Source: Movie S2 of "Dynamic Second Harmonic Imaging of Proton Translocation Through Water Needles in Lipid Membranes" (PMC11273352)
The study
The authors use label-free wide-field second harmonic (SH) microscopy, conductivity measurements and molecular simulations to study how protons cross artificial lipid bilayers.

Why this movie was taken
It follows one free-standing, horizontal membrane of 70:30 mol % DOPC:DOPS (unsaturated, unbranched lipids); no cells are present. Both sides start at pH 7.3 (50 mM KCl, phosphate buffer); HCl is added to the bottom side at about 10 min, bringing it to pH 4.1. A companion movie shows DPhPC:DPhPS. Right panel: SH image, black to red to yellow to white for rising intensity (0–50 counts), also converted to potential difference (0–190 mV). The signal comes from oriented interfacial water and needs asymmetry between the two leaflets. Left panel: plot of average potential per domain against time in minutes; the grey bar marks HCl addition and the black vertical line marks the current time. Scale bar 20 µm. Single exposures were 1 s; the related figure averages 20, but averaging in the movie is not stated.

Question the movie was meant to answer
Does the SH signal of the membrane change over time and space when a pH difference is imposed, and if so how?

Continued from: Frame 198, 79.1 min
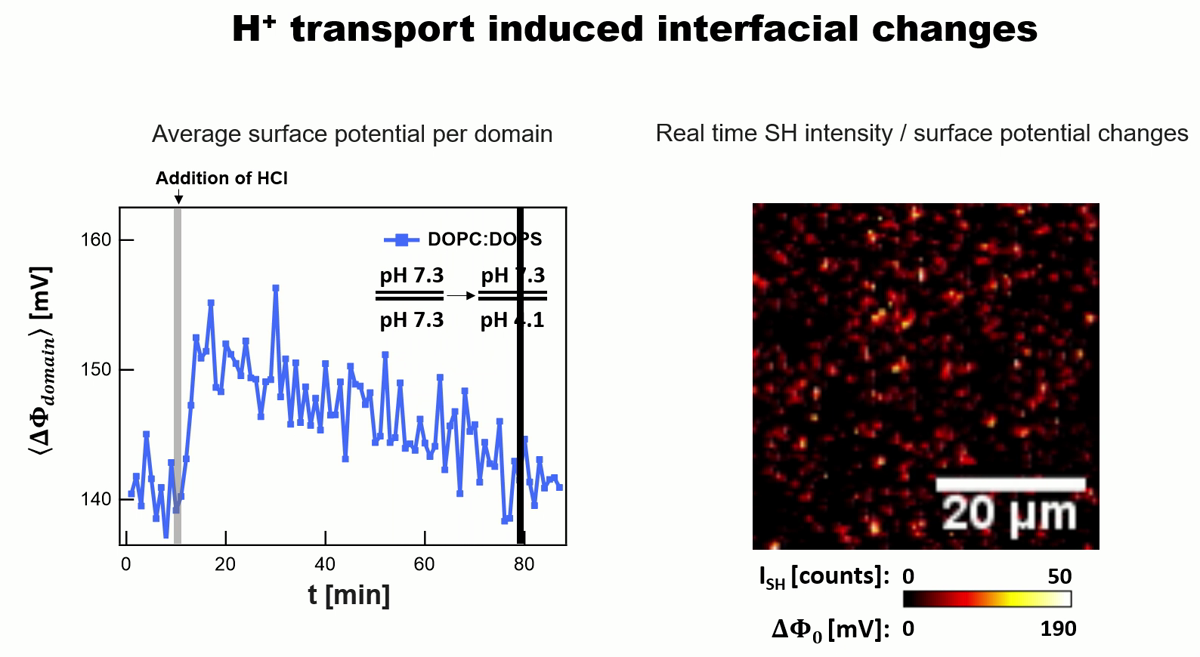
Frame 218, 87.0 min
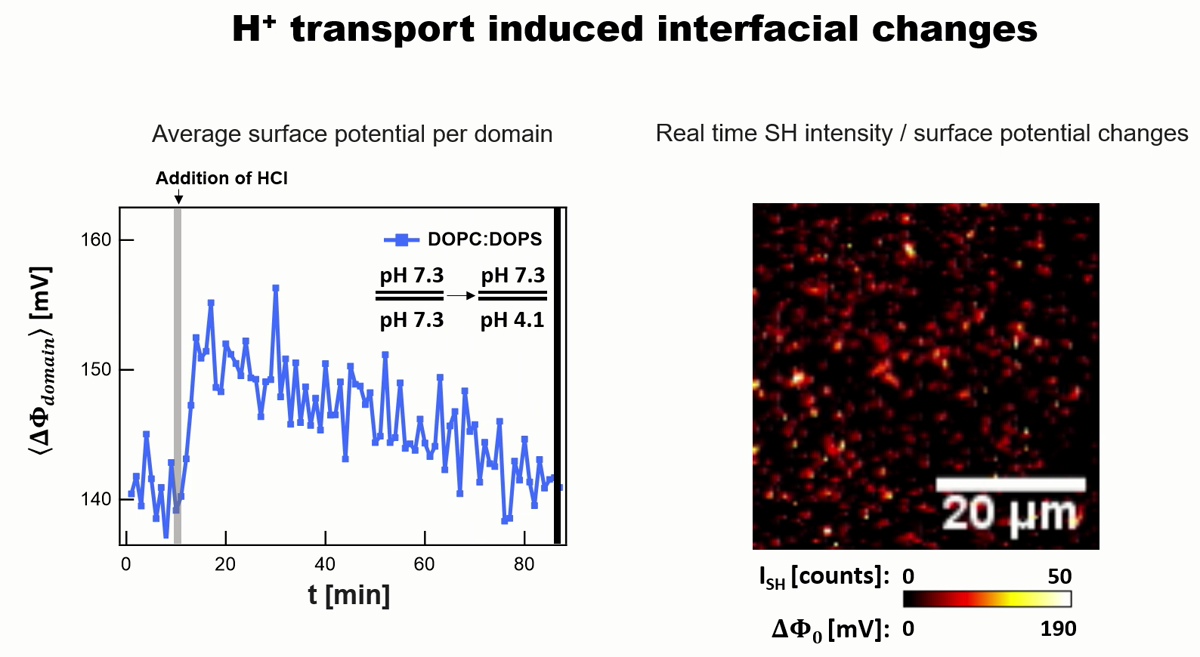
The membrane has settled at an average asymmetry indistinguishable from rest: the average per domain eases from about 144.5 mV at 80 min to 139.5 at 82, then stays near 141 from 84 to 87, against a resting centre of about 141. The image agrees, with patches again covering some 4% of the membrane, as before acid. An acid response that built in about four minutes has therefore taken roughly an hour to fade.

Net acid crossing or lipid flip-flop has probably brought upper-leaflet DOPS close to the lower leaflet's protonation. A rise in lower-side pH or focus drift could contribute, but the companion DPhPC:DPhPS membrane stays near 150 mV over the same period, which points to a step that depends on the lipid core. Matching leaflets need not mean matching baths.

Strong local imbalances have not died out. A saturated spot about 2.5 µm wide appears at 81.8 min, and another, with a smaller companion some 8 µm away, at 85.8; each is gone by the next view. Proton crossing may continue intermittently through brief defects, but spots that persist at resting asymmetry could equally be spontaneous fluctuations or drifting debris.

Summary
This bilayer gives second harmonic signal where its two leaflets orient interfacial water unequally. At rest, with pH 7.3 on both sides, micrometre patches of imbalance covered about 4% of the membrane and kept changing position, and the average per domain was about 137–145 mV. (The 1.0 min image is the same exposure as at 38.7 min, so it does not represent rest.) After HCl reached the lower side at about 10 min, the average rose to about 152 mV by 14 min and patches spread to about 9–10% of the area, probably because lower-leaflet DOPS became more protonated than upper-leaflet DOPS, although proton flux may also disturb interfacial water. The average stayed mostly near 148–152 mV until about 26 min, with peaks of 155 at 17 min and 156 at 30 min. From about 33 min it declined noisily, to about 144–145 mV between peaks by 57 min and about 141 mV at 84–87 min. Net acid crossing or lipid flip-flop probably made the leaflets more alike. Throughout, patches reshuffled and saturated spots appeared and vanished, almost never at the same place in successive views.

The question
In time, yes for this membrane: the average potential per domain rises by about 11 mV within four minutes of acid, then returns to the resting range over roughly an hour. The image follows the same course: its total signal is about 45% above rest at 14–26 min and back at rest by 80–87 min. In space, the extra signal comes as more, slightly larger patches across the whole field, not at fixed sites. Patches turn over just as completely before acid, so the movie does not show that the gradient causes the turnover. In the companion DPhPC:DPhPS movie acid gives a similar rise, to about 153 mV, but the average is still near 151 mV at the end. This makes general drift a poorer explanation for the fade and points to the lipid core. It still does not show protons crossing, and each lipid is one membrane without a no-acid control.

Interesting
1. The asymmetry fades in DOPC:DOPS but not in the branched-lipid companion. The leaflets may equalize through proton crossing or PS flip-flop. Vesicles given Ca²⁺ behaved alike: the signal vanished within 30 min in DOPC:DOPA but held in DPhPC:DPhPA, read as ions crossing through transient pores (PMC9989880). The contrast is clear, its cause here uncertain. Measure pH near both surfaces, follow NBD-PS flip-flop with dithionite, and repeat both lipids without acid.

2. Saturated spots, often 2–3 µm wide, come and go in about a third of views before acid and about as often during the plateau, so here they do not report the gradient. In the companion they rise from about one view in six to about two in three after acid. They could be spontaneous defect clusters, some conducting protons, or debris. Their brevity is clear, their nature is not. Record continuously with membrane current and fluorescent lipid in several membranes of each kind.

3. The plotted response is only about 8%, while the number of visible patches rises from about 50 to 90 per field and returns to about 50. Averaging per domain hides most of the change, probably because acid lifts many weak patches above the visible level instead of making bright ones much brighter. I am fairly sure of the counts, less so of the reason, because a threshold affects both. Titrate the lower pH while measuring patch number, area and whole-field intensity, with pure DOPC as control.

